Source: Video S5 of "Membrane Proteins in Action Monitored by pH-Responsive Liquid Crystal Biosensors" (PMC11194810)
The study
The authors place purple membrane patches, native lipid membranes packed with the light-driven proton pump bacteriorhodopsin, on a thin liquid crystal film held in a TEM grid under buffer, and ask whether the film can report the pump's activity. No cells are present.

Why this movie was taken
It belongs to a set comparing light intensities and membrane concentrations on a simplified sensor, UV-treated 5CB liquid crystal. Here: pH 6.3 buffer (10-times diluted PBS, 150 mM KCl), 5 µg/mL purple membranes, full-power microscope lamp (2 mW/cm2). The same sensor had already had 20 min at about 0.4 mW/cm2. Single view, transmitted light, crossed polarizers. There is no fluorescent marker: colour and brightness reflect liquid crystal alignment and film thickness. This film is bright and coloured in lower-pH buffer and dark in higher-pH buffer, switching between pH 7 and 7.7. 3 frames per min for 20 min. Scale bar 25 µm.

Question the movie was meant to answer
Does the appearance of the film change during full-power illumination, and if so where, how and how fast?

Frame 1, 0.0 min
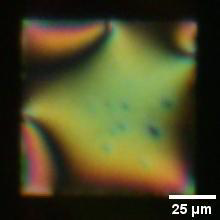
The sensor pairs a biological pump with an optical reporter. Purple membrane, from the archaeon Halobacterium salinarum, is a lipid sheet crowded with bacteriorhodopsin, whose retinal isomerizes on absorbing light and drives a proton out of one face while another is taken up at the opposite face. Open patches enclose no compartment, so any proton change should be local and depend on how each patch lies on the film. The UV-treated 5CB probably carries acidic photoproducts that, once deprotonated at higher pH, act like surfactants and stand the mesogens upright, making the film dark; protonated, they let the mesogens lie flat and the film stays bright. Full-power light now tests whether pumping shifts that balance.

At pH 6.3 the film starts in its low-pH state, tilted or planar and birefringent across most of the grid square, even after the earlier dim exposure. The curved dark bands, some converging at the grid walls, probably mark mesogens aligned with a polarizer, so they need not mean high pH. A few micrometre-scale darker spots in the central and lower film could be membrane patches or aggregates locally disturbing alignment, but without a label their identity is a guess. One frame cannot show whether the pump is working.

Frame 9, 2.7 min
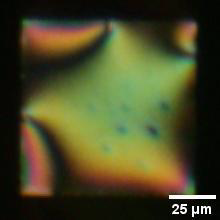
The film as a whole stays in its low-pH state through the first 2.7 min of full-power light: the broad bright field persists and the dark bands at the grid walls hold their places. A slow film-wide change has already begun, because the central interference colour edges up to about 1 µm toward the lower wall, probably a small loss of retardance. Bacteriorhodopsin need not be idle. Its photocycle takes about 10 ms (PMC7563565), but phosphate buffer and diffusion should erase most of a patch's proton gradient. Extra acid would also be hard to see in a film already bright, whereas full darkening would need a local rise from pH 6.3 to above about 7.

The small spots change more clearly. Just below the centre, two neighbouring disturbances merge into one darker spot by about 1.5 min. A spot above it fades slightly, while the one above the darkest spot darkens and moves about 2 µm, mostly toward it. Single purple membranes are typically under a micrometre, so these are probably aggregates, or distortions spreading around patches. Patches drifting or settling could explain this as well as local alkalinization on a proton-uptake face.

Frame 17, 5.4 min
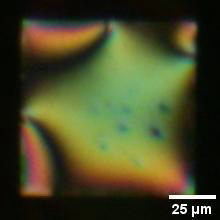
Objects at the film's surface stay mobile while the bulk alignment remains in its low-pH state. Several spots shift by roughly 1 to 3 µm in different directions: the two lowest move up and left, while the darkest edges down and right. Because the wall bands stay put, this is not stage drift. Membrane aggregates sliding along the fluid interface would explain it, though distortions shifting within the liquid crystal remain possible. No spot grows steadily into a spreading dark domain, as would be expected if pumping were pushing the film past its switching pH.

The interference colour of the central film also creeps toward the lower wall, and the spots there carry a similar central-type colour. If colour order rises toward the walls, as the sequence suggests, both mean slightly lower retardance. Mesogens tilting up modestly is one reading; film thinning or lamp warming is another. Neither change shows that bacteriorhodopsin is responsible.

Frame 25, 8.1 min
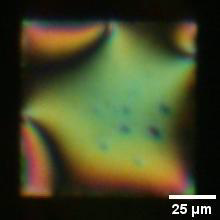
The suspected membrane aggregates slow down while the film stays in its low-pH alignment. Most spots shift by about 1 µm or less and none merge; the one just below the centre makes the largest move, about 1 to 1.5 µm toward the darkest spot. The darkest one neither spreads nor clears, and the faint spots left of centre keep their contrast, so they probably remain in place. Aggregates held at the liquid crystal interface would explain this, and the earlier mobility may have been settling.

The film-wide drift does not settle. The central colour advances about another 1 µm toward the lower wall, within the pace seen so far, probably a further small loss of retardance. Lamp heating of a thin film should level off, so the continuing drift weakens warming as a cause without excluding it. Around a micrometre-sized patch, protons should reach a steady balance within well under a second, so if pumping contributes, something slower must set the pace. Thinning, membrane adsorption or rearrangement of the acidic photoproducts at the interface could do so.

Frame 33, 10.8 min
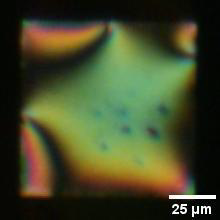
The film holds its low-pH alignment past halfway, so full-power light has still not pushed any visible region through the pH 7 to 7.7 switch. The suspected membrane aggregates are becoming active again. A faint disturbance about 5 µm to the left of the spot above centre strengthens from about 10.2 min and joins onto it, so by 10.8 min the two form one broad patch. Two aggregates gathering at the interface would explain this. A faint spot farther left also darkens, probably through firmer contact with the liquid crystal or a small focus change.

The two right-hand spots edge about 1 µm toward the centre while the spot just below centre edges slightly less than 1 µm toward them. Opposite shifts argue against stage drift, and slow sliding or elastic attraction through the liquid crystal could cause them. The darkest spot does not spread, but its core moves further along the interference colours, so its local distortion is probably growing. The central colour creeps about another 1 µm toward the lower wall, still consistent with slow thinning, lipid adsorption or mesogen tilt.

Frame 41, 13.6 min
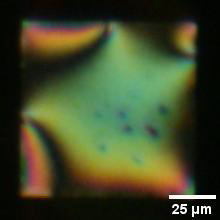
The film keeps its low-pH alignment through 13.6 min, while the small disturbances in its centre reorganize. The broad patch above centre tightens into one darker, compact spot between about 11 and 12 min, so the two disturbances that joined have become one. It then lies about 1 µm nearer the spot below it. The faint spot farther left stays as dark as before, and the two lowest spots darken a little while shifting only about 1 to 1.5 µm. Suspected membrane aggregates gathering along the interface, perhaps drawn together by liquid crystal elasticity, would explain this; a focus change alone would not move one spot relative to another.

The compacting spot takes on an interference colour closer to that of the darkest spot's core. If colour order rises toward the walls, that means locally lower retardance, so mesogens there probably tilt more or the film thins. Local alkalinization could do this, but so could direct membrane contact, and no spot spreads. The central colour advances more than another 1 µm toward the lower wall, continuing the slow drift rather than switching.

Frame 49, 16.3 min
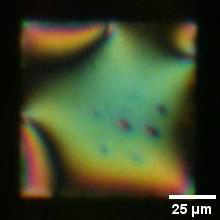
Two of the suspected membrane aggregates merge while the surrounding film keeps its low-pH alignment. The spot above centre closes on the one below it, from roughly 8.5 µm apart at 13.6 min to between 6 and 7 µm at 15.3 min, and the two are still distinguishable at 15.6 min. By the next frame, at 15.9 min, a single elongated spot lies between their former positions and stays there. A slow approach that speeds up near the end suggests attraction that strengthens at short range rather than random drift, probably because overlapping distortions cost the liquid crystal less elastic energy; capillary attraction at the interface could act similarly.

The merged spot gains the same core interference colour as the darkest spot, which barely moves. Its core starts changing as the pair joins and continues over the next half minute, so the lower retardance probably reflects combined distortion or more membrane in one place. That does not separate membrane contact from local alkalinization, because an aggregate with more membrane would also hold more pump. The darkest spot may be an older merger. The central colour also spreads about another 1 µm, continuing the slow drift, with no spreading dark domain.

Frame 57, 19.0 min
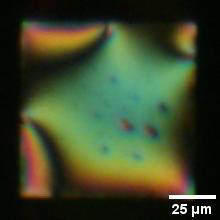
The membrane population at the interface is still changing late in the exposure, while the film keeps its low-pH alignment. A small new disturbance appears abruptly in the upper centre: nothing stands out there through 16.3 min, yet one frame later, at 16.6 min, it already has about two-thirds of its later contrast. It darkens further over the next minute or so and shifts about 1 to 1.5 µm toward the centre. A patch or aggregate arriving from the buffer and landing on the liquid crystal would explain so sudden an onset better than slow strengthening of an object already there. Its neighbours do not sharpen at that moment, which argues against a focus change.

The merged spot moves gradually toward the darkest one, narrowing their separation from roughly 15 to 13 µm, mostly through its own motion. The spot above the darkest one shifts about 1 µm away, so the stage did not simply drift. Elastic or capillary attraction, as proposed for the earlier merger, probably draws the pair together. Their cores shift further in interference colour, suggesting a stronger local distortion, but neither seeds a spreading dark domain. Nothing here isolates proton pumping from membrane adsorption and rearrangement.

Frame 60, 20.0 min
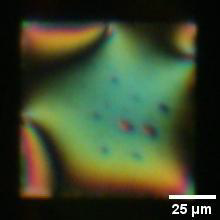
The exposure ends with the film still in its low-pH alignment: after 20 min at full power, no region has gone dark through the pH 7 to 7.7 switch, and the wall bands keep their places. The clearest late change is local. The faint spot left of centre darkens by 19.3 min and stays darker, while its neighbours nearly keep their positions. A suspected membrane aggregate making firmer contact with the liquid crystal would explain this, though a slight focus change could contribute. The merged spot and the darkest one close by a little over 0.5 µm and remain separate, so their attraction is still a guess.

Over the movie, the film's colours drift steadily, advancing about 9 µm near the lower wall, while micrometre-scale spots appear, move and merge. Adsorption and interfacial rearrangement explain the spots more simply than pumping. The drift toward lower retardance is harder to assign: rising pH at the interface, adsorbing lipid and thinning would all move the film that way, short of switching. Bacteriorhodopsin need not be idle, because buffering could hide its activity and an already bright film barely reports added acid. A dark control would be needed to separate light from time.

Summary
Bacteriorhodopsin in open membrane patches pumps protons when lit. UV-treated 5CB reports pH because UV makes a biphenylcarboxylic acid that, once deprotonated, stands the mesogens upright and darkens the film (PMC8877457). Through 20 min of full-power light the film kept its bright, low-pH alignment, with the dark bands at the grid walls nearly fixed.

Within that state, the central interference colour crept outward at a nearly steady pace from the start, about 9 µm in all near the lower wall. The colour order indicates falling retardance, by roughly 5 to 8%. Micrometre-scale spots, possibly membrane aggregates, moved by up to a few micrometres and merged three times: just below the centre by about 1.5 min, above the centre between about 10 and 12 min, and these two products with each other by 15.9 min. A new spot appeared abruptly in the upper centre at 16.6 min, and another left of centre darkened by 19.3 min.

Adsorption and interfacial rearrangement explain the spots more simply than pumping does. The film-wide drift is in the direction that rising interfacial pH would cause, but adsorbing lipid or thinning would look the same. Pumping may have occurred unseen, because buffer would dissipate its gradients and a bright film barely reports added acid.

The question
Yes, the appearance changes, but slowly and without switching. Film-wide, the central colour deepens and spreads toward the walls, as the 0.0, 5.4, 10.8, 16.3 and 20.0 min frames show. Locally, spots in the central and lower film move, darken, change core colour and merge over minutes; compare 10.8 with 16.3 min for the last merger, and 16.3 with 20.0 min for the new upper spot. No dark domain spreads.

The movie answers where, how and how fast fairly clearly, but answers only partly overall if the aim is a response to light. It has no dark or membrane-free control. The companion recording of the same film in dim light already shows the same colour sequence and gathering spots, and its colours advance nearly as far in 20 min, about 5 to 7 µm against 5 to 8 µm here from matching starting positions. So about five times more light made the drift only slightly faster, if at all, and time or accumulating membrane may set the pace. These are single recordings of one film, and the lamp's colour probably changed with its power.

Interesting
First, the last merging pair closed slowly, then became one spot within about 20 s after still being almost 6 µm apart, and the merged spot then approached the darkest one, from about 15 to 12.5 µm. Elastic or capillary attraction may gather membranes; bright spots also gather into fewer, larger ones in the companion recording of a dark film. The mergers are clear, their cause only a guess. Labelled membranes, tracked in light and dark, would test it.

Second, a spot appeared within one frame interval late in the movie, and the cores of the two strongest spots kept changing colour. Membranes may still be arriving and strengthening their contact, perhaps releasing lipid, which in other work forms domains that stand 5CB upright (PMC13143827). Confidence is moderate for arrival and low for lipid release. Fluorescent lipid and membrane-free buffer would test both.

Third, the film-wide drift could reflect interfacial pH, lipid spreading or thinning. Its direction, toward lower retardance, is fairly well supported, because film and spot cores pass through the same falling colour order; its cause is not. Lamp warming is less likely, because the drift did not level off. Measure retardance and temperature through light-dark cycles, with bleached or pump-inactive bacteriorhodopsin as a control and weaker buffer nearer pH 7 to expose any pumping.

